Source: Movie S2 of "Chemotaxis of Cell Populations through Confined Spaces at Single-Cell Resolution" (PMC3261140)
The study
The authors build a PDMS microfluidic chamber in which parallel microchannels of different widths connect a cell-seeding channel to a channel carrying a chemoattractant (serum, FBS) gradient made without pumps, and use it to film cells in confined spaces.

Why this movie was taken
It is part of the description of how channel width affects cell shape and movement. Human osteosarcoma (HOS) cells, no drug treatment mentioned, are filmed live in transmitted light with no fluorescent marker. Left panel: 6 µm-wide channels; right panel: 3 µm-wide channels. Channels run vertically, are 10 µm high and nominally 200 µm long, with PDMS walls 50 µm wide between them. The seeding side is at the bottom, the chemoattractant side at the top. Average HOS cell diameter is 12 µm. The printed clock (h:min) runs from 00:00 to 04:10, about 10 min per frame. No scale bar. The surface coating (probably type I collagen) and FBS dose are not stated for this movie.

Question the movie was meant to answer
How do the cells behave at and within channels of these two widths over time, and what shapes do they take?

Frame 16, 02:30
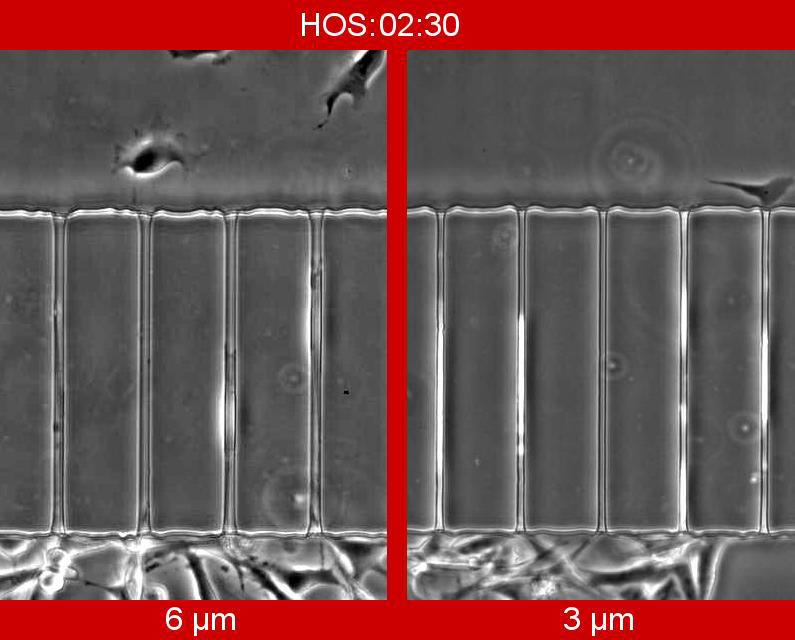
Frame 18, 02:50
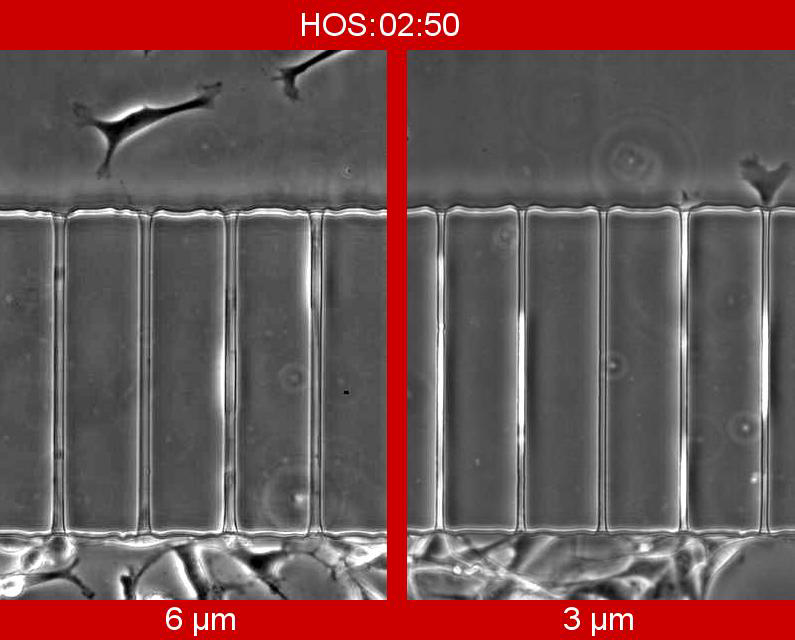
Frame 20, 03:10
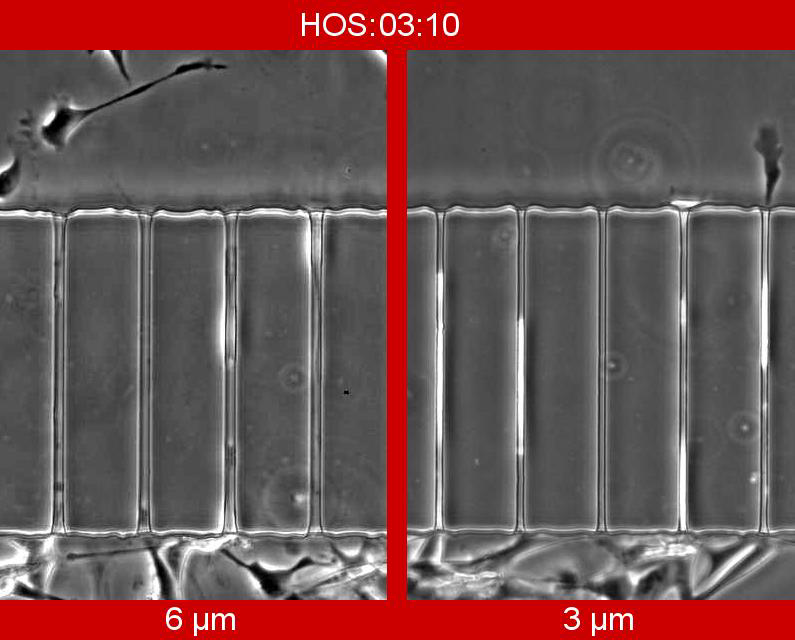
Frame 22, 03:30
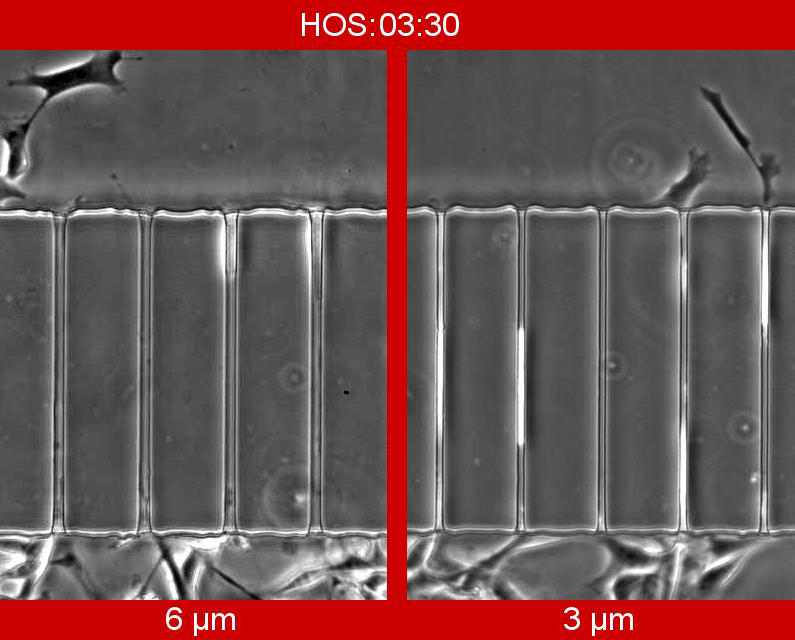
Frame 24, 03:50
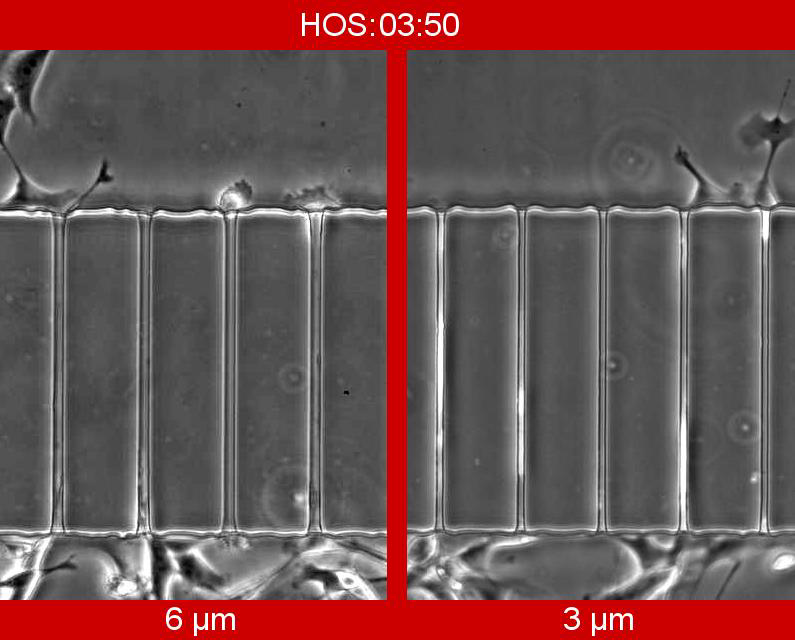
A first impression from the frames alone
Swellings move along the thread in succession, and the size of the outside protrusion seems to follow their arrival. One swelling goes from about 117-150 µm to the exit by 02:50, when a small ruffle appears, and it drains as a bright cap forms at 03:10. A second, smaller swelling climbs from about 135 to 165 µm by 03:30 while the cap becomes a wedge. The main bulk stays in the lowest 50-55 µm. By 04:10 the wedge has shrunk to a thin process. The cell may pump cytoplasm forward in pulses past a stuck nucleus, by local actomyosin squeezing or rear pressure, so that outside protrusion is limited by volume supply. Two cells in file could look alike.

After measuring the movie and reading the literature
Swellings travel up a squeezed cancer cell channel
In one 3 µm channel, two separate bulges of cell material move steadily towards the exit ahead of a slow main body, but the part outside grew after only one of the two arrivals, and the film cannot show whether this is one cell or two in a row.

Whether this is one cell or two cannot be decided: there is no nuclear or membrane label, and frames are 10 min apart. What is seen is that, in one of four occupied 3 µm channels, cell material does not advance as one plug. The empty neighbouring channel is flat to about one grey level after alignment, so the kymograph is reliable. A large swelling, separate from 02:10, moves from 97 to 165 µm and drains at the exit by 03:00. A smaller one, separate from 02:20, climbs from 67 µm and nears the exit only at 04:10. Fitted speeds are about 100 and 72 µm/h. Behind them a dense bulk stays in the lowest 58 µm until about 03:20, then creeps forward to 83 µm.

The proposed link with the outside protrusion holds in one of two arrivals. After the first, outside area rises from 232 to 740 µm2 in 30 min. It then falls to 411 µm2 while the second swelling climbs from 162 to 182 µm, with a small rise at the end. Correlation is negative at lags of 0-20 min and positive only near 40 min, which reflects one event. The late 'thin process' is only part of an object lying along the wall.

One cell is slightly favoured. The lower bulk has the length and brightness of the single dense body in channel 5, the large swelling has about two thirds of that signal, and the outside object is smaller than most free cells in the 6 µm panel. A faint thread is measurable in most frames to 23, and channel 5 shows that a large fan can stand outside before the dense body exits.

Several measurements oppose this. At 01:50 the leading mass held most of the signal, as bright as a body, with little at the entrance, so the later bulk mostly came in afterwards. The thread reads empty in frames 20 and 24-26. Total signal does not separate one cell from two. Two cells in file therefore remain at about 40%. Channel 1 has a patch that seems to drift backwards, and no clear forward packets are resolved in the other channels.

A stuck nucleus, actomyosin squeezing and rear pressure are untested. The source paper reports only cells that uniformly fill 3 µm channels. The closest known structure is the swelling ahead of the nucleus in migrating neurons, which stays near the soma. Movies S1 and S3 do not test the point.

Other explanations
1. Two cells in file, about 40%. FOR: frame 12 as above, with a dim break at 18-31 µm between leading mass and new bulk; total channel signal rises to frame 15; crowded seeding side; 6 µm cells also first appear outside as caps on the wall, some only 743-820 µm2. AGAINST: B has about two thirds of a body's signal and drains within 10-20 min; the outside object stays small and near the exit for about an hour; a weak thread remains in most frames to 23. Total signal does not decide: channel 4 peaks at 19.7k, channel 5 at 18.0k, channel 1 at 19.0k. Fig 5a shows cells in separate channels, so it gives no example of cells in file.
2. A cell that pinched into a leading fragment and a rear body, about 7%. FOR: empty-level signal in frames 24-25. AGAINST: channel 5 dips equally while its fan persists.
3. Optical artefact, under 3%. AGAINST: the empty neighbour channel is flat at the same times. Phase brightness is not linear in volume and the bulk is near saturation, so all integrals are rough.
4. For 'size follows arrival': ordinary protrusion cycles, independent of arrival, are enough. Channel 5's fan also fluctuates (441, 329, 534, 644, 289, 562 µm2, frames 13-18) with no consistent lag (n = 7 frames).

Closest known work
Nearest: PMC5532600 (opened, passages). Migrating neurons form a cytoplasmic swelling in the leading process, then the nucleus elongates and enters it; the review says other migrating cell types lack it. Same: a swelling ahead of the presumed nucleus. Different: it sits near the soma. Left as new: swellings that separate from the bulk and travel over 100 µm in a tumour cell channel, if one cell.
PMC12307229 (opened, passages): depleting central actin in dendritic cells lets the leading edge dissociate from a trapped body. Same: front outrunning body; different: leukocytes, no travelling swellings in the passages read.
PMC6391022 (not opened; search abstract): bleb inflation with cytoplasmic inflow at constant cell volume. Different structure.
PMC3261140 (source, opened): uniform filling only.
No search result reported travelling swellings in tumour cells in channels; only open titles and abstracts are covered.

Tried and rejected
Lagged correlation of near-exit signal and outside area: no short-lag relation; channel 5 inconsistent, n = 7. Total phase signal as a cell count: other channels reach nearly the same value. Unaligned row-wise RMS as a gap test: wall jitter gave about 5-15 in the empty channel; replaced by aligned lumen means. Dark stretches as proof of a gap: channel 5 dips equally. Movie S1 kymographs: too coarse.

